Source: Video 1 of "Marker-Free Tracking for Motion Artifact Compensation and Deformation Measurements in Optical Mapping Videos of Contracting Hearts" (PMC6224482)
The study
The authors film isolated, Langendorff-perfused rabbit hearts, beating freely without an uncoupling drug, and test a 2D optical-flow algorithm that follows tissue motion without attached markers.

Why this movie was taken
It illustrates the tracking on a left ventricular surface during pacing and the onset of ventricular fibrillation. One camera views the hanging heart from the front, apex down; only in-plane motion can be tracked. Hearts were stained with the voltage-sensitive dye Di-4-ANEPPS (fluorescence falls on depolarisation). The first frame is a grayscale camera image; the last is a plot of points. In the plot, black points mark displaced tissue segments and gray points their reference positions. How and when the display changes in between is not stated. Recordings were made at 500 frames per second, 128 × 128 pixels; the interval between movie frames and the exact scale are not stated.

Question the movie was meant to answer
How does the ventricular surface move and deform in the image plane during pacing and as fibrillation begins, and can this be followed without markers?

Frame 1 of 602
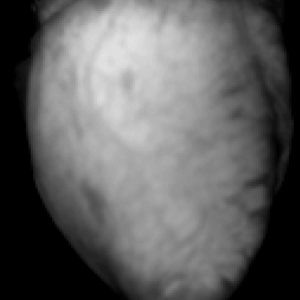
The left ventricle of an isolated rabbit heart hangs with its base uppermost and its wall tapering toward the apex. Retrograde perfusion through the aorta feeds the coronary arteries, so the muscle stays alive without a body. In ventricular muscle generally, a paced action potential spreads from myocyte to myocyte through gap junctions, and calcium entering each cell triggers further release from the sarcoplasmic reticulum, so the myofilaments shorten. Because fibre direction rotates through the wall, this shortening makes the ventricle shorten, thicken and twist. With no uncoupling drug here, excitation can still drive contraction. The experiment asks how the surface deforms when pacing coordinates that sequence, and how this changes when fibrillation breaks activation into disorganised waves.

One image cannot show whether the muscle is contracting or relaxing, or which rhythm it is in. Di-4-ANEPPS loses fluorescence on depolarisation, but the brighter patch toward the base cannot be read as resting tissue, since uneven illumination, dye loading and surface curvature also set brightness. The epicardium carries darker spots, streaks and furrows, some probably vessels or folds. This native texture should move with the tissue, giving the tracking its landmarks, although motion toward the camera or out-of-plane twist will be missed.

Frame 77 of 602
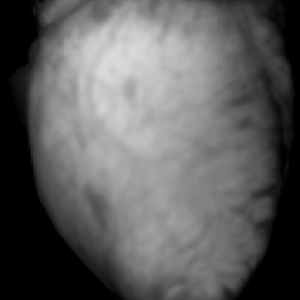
The ventricle goes from organised beats into disorganised activation, most likely the onset of fibrillation. Three times the whole surface dims by 7–9% almost at once, at frames 3–5, 21–23 and 31–33, then brightens as the membrane repolarises. Di-4-ANEPPS loses fluorescence on depolarisation, so these are three activations, presumably paced, the third after only about half the first interval. The apex dims first in each.

The muscle answers electrically and then mechanically. After the first activation the wall shortens about 3% along its axis and widens about 3%, then relaxes by frame 21. After the second it shortens again, and the third arrives before it has relaxed.

The pattern breaks at about frames 39–41. The brighter flank and apex depolarise again while the base of the darker flank is still recovering. By 47–49 the darker flank is depolarised while the brighter one has recovered, and by 55 this is reversed. Unrecovered muscle probably blocked or slowed part of the fourth wave. Tissue sliding through uneven light adds to the changes, but the regional differences persist when the tissue is followed.

Motion does not stop; it grows and becomes regional. Near frame 59 the base of the brighter flank sinks about 9 camera pixels and the apex only 2–3. At frame 77 the wall is again about 3% shorter and wider than at the start.

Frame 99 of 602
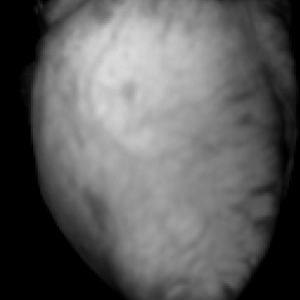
The ventricle keeps fibrillating: its regions depolarise at different times, while the coupled wall still swings as a large body. At frame 79 the base is depolarised while the apex of the brighter flank has recovered. At 85 the darker flank is dim and that apex bright, at 89 the relation is reversed, and by 93–95 the darker flank is depolarised again. No drop now takes in the whole surface, as each activation did during the organised beats.

The gross motion alone would not reveal this. The tissue sinks, lifts at about 85, swings toward the brighter flank at 89, swings about 6 camera pixels toward the darker flank at 95, sinks again and ends close to where it was at 77. Neighbouring segments pull on one another, and the suspended heart has inertia, so local contractions at different phases can add up to a smooth, large movement. Smooth motion is therefore not evidence of an organised rhythm.

The wall stays about 2% shorter along its axis than before the first beat. A likely reason is that activations arrive too often for full relaxation, though turning out of plane could contribute.

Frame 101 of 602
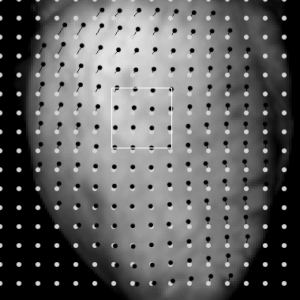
The ventricle is back at the quiet moment before the first organised beat. The picture under the new tracking grid matches frame 1, so the recording has been restarted with the measured displacement drawn on it; the abrupt change is not a sudden return to rhythm.

Since the first depolarisation comes only a few frames later, this is relaxed, resting muscle. Relative to the reference configuration its wall is about 2% longer and 1–2% narrower. The reference must therefore come from another moment, when the wall was shorter, so displacement from it is not the same as contraction.

The difference is uneven. Tissue at the base of the brighter flank lies farthest away, toward the base and inward. Midwall tissue is shifted modestly toward the base, and the apex on that side has hardly moved along the long axis, so this flank is about 4–5% longer. The darker flank has shifted toward the base with little change in length. Neighbouring segments are displaced in similar directions, as expected of a coupled sheet, but smoothness alone does not identify rhythm.

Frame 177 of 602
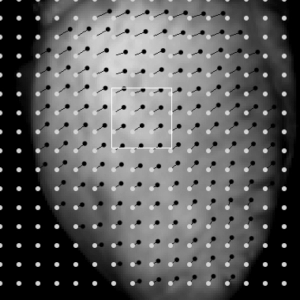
The ventricle replays its three organised beats at about half the earlier pace, and the path of excitation is now visible. Depolarisation dims the apical half first and reaches the base within two to four frames, at about 107–109, 143–147 and 163–167. The third follows the second after about 20 frames, against 37 for the first interval. Early activation of the apex fits a stimulus or early breakthrough near it, though no pacing mark is shown.

Contraction follows excitation. Around 107–109 the apex of the darker flank lifts and moves inward and the apical wall turns several degrees. By 117 the wall has lost about 3% of its length and gained about 3% in width. It then relaxes slowly, lengthening again by 141 as it drifts toward the brighter flank. The second activation shortens it once more. At 159 the tissue coincides with its reference: fluorescence has recovered, but the wall is still shortened, so the reference is not fully relaxed muscle. The third beat begins from that state, and little relengthening precedes it.

By 177 the base has swung about 5 camera pixels toward the darker flank and the apex about half as far. Recovery is now uneven: the base of the darker flank is still dim while the apex and brighter flank have brightened. That leaves the next wave facing muscle that is partly unexcitable.

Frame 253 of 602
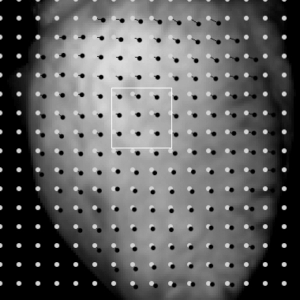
The ventricle passes into fibrillation. A fourth activation starts at the apex and brighter flank at about 179, roughly 15 frames after the third, and takes at least 8 frames to spread where earlier waves took two to four. It meets the base of the darker flank before that muscle has recovered. By 193–197 the darker flank is depolarised while the brighter one has repolarised, and by 207–209 this is reversed. Slowing or block at refractory tissue, followed by re-entry, would produce this, but a full circuit is not seen and most of the heart is hidden.

Activation is now fast and local: each region depolarises about every 14 frames, and distant regions no longer rise and fall together. Movement through uneven light explains about a quarter of the brightness change; the patchiness remains when that part is removed.

Mechanics fragment too, within a still continuous wall. Around 191–197 the brighter flank is widened while the base of the darker flank is narrowed by 7–8%. The base of the brighter flank lifts about 5 camera pixels, then falls about 5 below its reference at 217 while the darker base hardly descends. Near 211–215 the brighter-flank base lies toward its own side while the apex swings the other way. The apical brighter flank goes from 8% longer to nearly 6% shorter. Depolarised muscle is probably stretching neighbours in another phase. By 253 the displacement is again modest, but that is not rest, as activation continues.

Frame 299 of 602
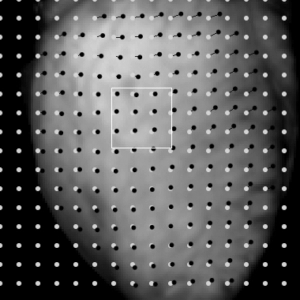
The ventricle goes on fibrillating, although its waves become somewhat larger. Regions still depolarise about every 14 frames and mostly out of step, but at 271–277 and again at 285–289 most of the visible surface dims within a few frames. The second of these takes in about three quarters of it. Fewer, broader wavefronts crossing this face would explain that; the hidden side could be doing something else.

Large, smooth motion accompanies this. Tissue sinks and shifts toward the darker flank at about 257, lifts 3–4 camera pixels almost everywhere at 269–271, and swings toward the brighter flank at 277 with the base still raised. By 287 the base has swung about 6 camera pixels the other way and the apex about 4, and by 293 the surface has sunk. A broad wave can recruit enough muscle for a vigorous local contraction, and the swing of the hanging heart adds to it.

The tissue ends sheared, with the base farther sideways than the apex and the darker flank higher than the brighter one. The wall never settles into the near-uniform state that followed each organised beat.

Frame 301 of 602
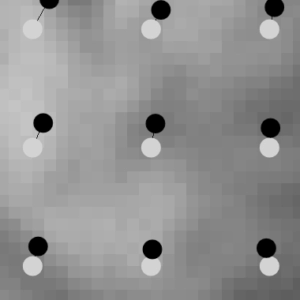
The midwall muscle is seen in close view at the quiet moment before the first organised beat. The nine segments are displaced as the same tissue was at frame 101, so the recording has been restarted on the outlined square, about 25 camera pixels wide. The change from mostly sideways to mostly baseward displacement is that jump in time, not a contraction or a return to rhythm.

All tracked segments lie baseward of their references, by about 1.5 to 2.5 camera pixels. The patch is about 3–4% narrower across and slightly longer along the axis, as relaxed wall is when compared with a reference taken while it was shortened. Its brighter side is a little higher, so it is also slightly turned or sheared.

The segments are displaced almost together, as in mechanically coupled myocardium. The brightness pattern within a single picture is mainly surface texture and lighting; only its change over time could report voltage.

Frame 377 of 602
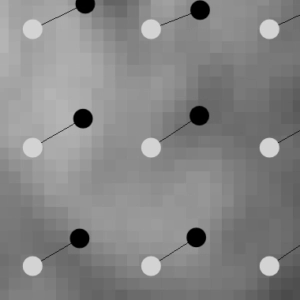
The midwall patch shows excitation preceding contraction in three organised beats. It dims abruptly at 305–309, 341–345 and 361–365, over its whole area, and brightens again as the membrane repolarises. These times match the whole-surface depolarisations already seen, and the third interval is again only about half as long as expected from the first two. At the first dimming the landmarks have moved less than a camera pixel, so motion does not explain the fall, and depolarisation is the likely cause.

Shortening comes a few frames later. By 313 the patch has lost about 3% of its length and gained about 4% in width, as the whole wall did. It swings about 3 camera pixels toward the darker flank, drifts back toward the brighter flank as the wall relaxes, and is close to its reference by 357, when fluorescence has recovered but the wall remains shortened. The third activation begins from there.

By 377 the patch has swung about 4 camera pixels toward the darker flank. Within it, the central column's basal half is roughly 10% shorter than its reference while its apical half is slightly longer, so contraction or recoil is uneven even over this small area. Neighbours still follow nearly parallel paths.

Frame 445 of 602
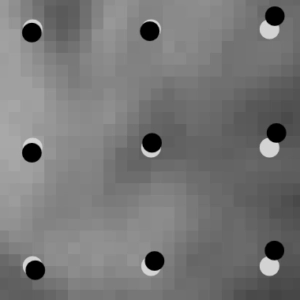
The midwall patch is fibrillating: it now depolarises about every 10–14 frames, at roughly 385, 395, 407, 419, 431 and 445, where the organised beats came 36 and then 20 frames apart. Most activations begin before the brightness has returned to its resting level, so the muscle is being re-excited early in recovery.

Its motion does not follow these activations one for one. The patch sinks, rises about 6 camera pixels near 395–397, sinks more than 4 below its reference at 421, rises again to about 5 at 433 and is near its reference at 445. It turns 4–5 degrees one way in both lifts and as far the other way during the descent, and widens nearly 4% near its lowest point. Such motion is probably the sum of pull from muscle elsewhere, local shortening and swing of the hanging heart, so the patch's displacement cannot be read as its own contraction.

Small displacement does not mean rest here either. At 445 the patch has just depolarised again, its darker side sits higher than its brighter side, and it is slightly widened. The dark landmark stays with its segment, so tracking holds through the faster rhythm, and smooth motion across so small a patch says little about rhythm.

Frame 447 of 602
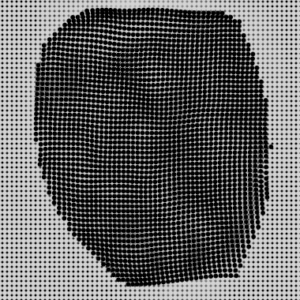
The ventricle is shown once more at rest before the first organised beat, now as a dense map of its whole surface. The position of its base, apex and flanks matches frame 101, so the jump from the fibrillating patch is another restart of the recording. No change of rhythm has occurred in the muscle.

The tissue rows bend in broad waves because relaxed wall is compared with a reference taken while it was shortened. They dip apexward in the upper midwall, then climb toward the darker flank, and near the apex they tilt baseward on that side. Regional differences in how far the wall shortens and turns during a beat would leave this pattern, although curvature and out-of-plane turning may add to it.

Neighbouring rows bend smoothly, as in a continuous, mechanically coupled sheet. One lone point beyond the darker flank is probably an isolated boundary segment. Dark bands partly reflect overlap between displaced and reference points, so they map neither strain nor voltage, and this display carries no fluorescence.

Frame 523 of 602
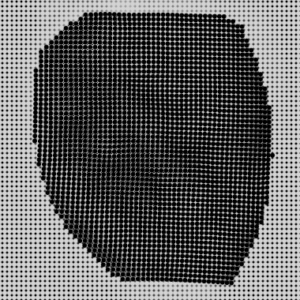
The ventricle contracts. This is the first organised beat again, about five times slower than in the grid display, so the mechanical response to one activation can be followed closely. The tissue barely moves until about frame 470. Then the apex of the darker flank lifts and moves inward by about 2 camera pixels, while tissue there spreads sideways beside a more crowded band. By its place in the beat, this is when depolarisation was seen entering from the apex, so apical muscle probably shortens first and stretches neighbours not yet active.

From about 485 to 515 the whole wall rearranges. The base descends about 2 camera pixels, the apex rises on the brighter flank, and that flank shortens by about 3%. The apex on the darker flank, after its early lift, sinks again, reversing the apical tilt. Opposite movement on the two sides could come from torsion of the wall, which a single view cannot separate from turning of the heart.

The rows straighten into a nearly regular lattice. This is not relaxation: the reference was taken while the wall was shortened, so the even lattice marks the contracted state and the earlier bends marked rest. The lone point moves with the adjacent flank.

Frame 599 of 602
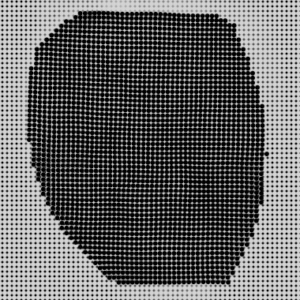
The ventricle holds its contraction and then begins to relax. The tissue changes little until about frame 545, with the rows still close to the shortened reference. It then drifts steadily toward the brighter flank, by about 3 camera pixels at the base and midwall and somewhat less at the apex.

The wall lengthens again as it drifts. The apex on the brighter flank descends while the base rises slightly, so that flank regains 1–2% of its length, and the darker flank hardly changes. Gentle bends return to the midwall rows, in the direction of the resting pattern. Falling calcium and detaching crossbridges would let the wall relengthen in this way, with recoil of the suspended heart carrying it sideways. The drift is slower than the rapid rearrangement at the start of the beat, as relaxation here is slower than onset.

Neighbouring segments move together. This is still the first organised beat, before its second activation, so the small motion is not fibrillation.

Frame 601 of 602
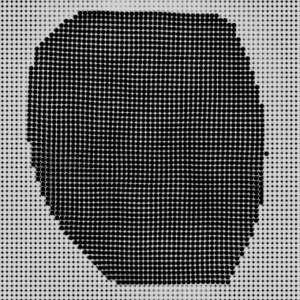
The ventricle is still relaxing from the first organised beat when the view ends. Tissue at the base, apex and both flanks shifts by less than about half a camera pixel, continuing the slow drift without a new rearrangement. The gentle midwall bends persist, as expected of wall that is part of the way back to its resting shape.

This last display has covered only that one beat, at about a tenth of the pace of the opening view. It stops before the second activation, so its smoothness says nothing about fibrillation. The disorganised activity belongs to the later part of the other three displays, where the tissue also moved as a continuous sheet but its regions depolarised out of step.

Across the movie, the epicardium's own texture was enough to follow shortening, relaxation, swings and regional stretch. Displacement alone would not have placed the onset of fibrillation; the voltage-sensitive brightness of the followed tissue does.

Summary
Ventricular myocytes are joined electrically by gap junctions and mechanically by their junctions and matrix. Without an uncoupling drug, each depolarisation still leads to contraction. The movie shows one episode four times: in plain view (1–99), with a tracking grid at half pace (101–299), as a close midwall patch covering most of it (301–445), and as a dense map of the first beat alone, about ten times slower than the opening (447–601). Times are frame numbers because the interval is not stated.

Three organised, presumably paced activations come first. Di-4-ANEPPS fluorescence falls over the whole surface at 3–5, 21–23 and 31–33 (107–109, 143–147 and 163–167 with the grid), sweeping from apex to base. The wall then shortens about 3% along its axis and widens about 3%; the dense map shows this from about 470 to 515, then slow relaxation. The third activation arrives early, before the wall has relaxed. After it, the base of the darker flank recovers late. A fourth wave (about 39–45; 179–187) spreads slowly, and from then on regions depolarise out of step.

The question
The movie answers it, if brightness is read along with motion. During pacing, one depolarisation gives one cycle of shortening and relaxation. In fibrillation the local interval falls to about 14 grid frames, from 37 and then 20. Correlation between tissue regions drops from about 0.8 to 0.2–0.3, and this survives removal of the part of the brightness explained by motion. The motion does not become small or visibly torn: excursions are as large or larger, but neighbouring regions stretch and shorten in opposite phases by up to 8%, and base and apex can swing in opposite directions.

Markerless tracking works throughout, as landmarks stay with their segments. The reference (about frame 159) is a shortened wall, so small displacement does not mean rest. There is no ECG or pacing mark, and torsion cannot be separated from turning out of plane. If the slowest display shows every camera frame, the paced interval was about 0.36 s and the fibrillation rate about 7 per second; contracting rabbit hearts elsewhere fibrillated at 13.1 ± 4.9 Hz, some below 10 Hz [PMC7264405].

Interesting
The fourth wave met late-recovering muscle at the base of the darker flank. Uneven recovery after an early beat may have broken it; regional differences in action potential restitution can do this in simulated tissue [PMC1261529]. Confidence is moderate for the late recovery and low for the mechanism. Panoramic mapping with varied coupling of the early beat would test it.

Large smooth motion persisted while activation was fragmented. Coupling and inertia of the hanging heart may sum many local contractions. I am fairly sure of the contrast but unsure of the cause. Repeating with the heart steadied, and measuring 3D strain, would show how much motion is swing.

Near the end of the grid display, about three quarters of the surface depolarised within a few frames (285–289). Fibrillation may briefly organise into broad waves on this face. Confidence is low; ratiometric voltage imaging over longer episodes would test it.

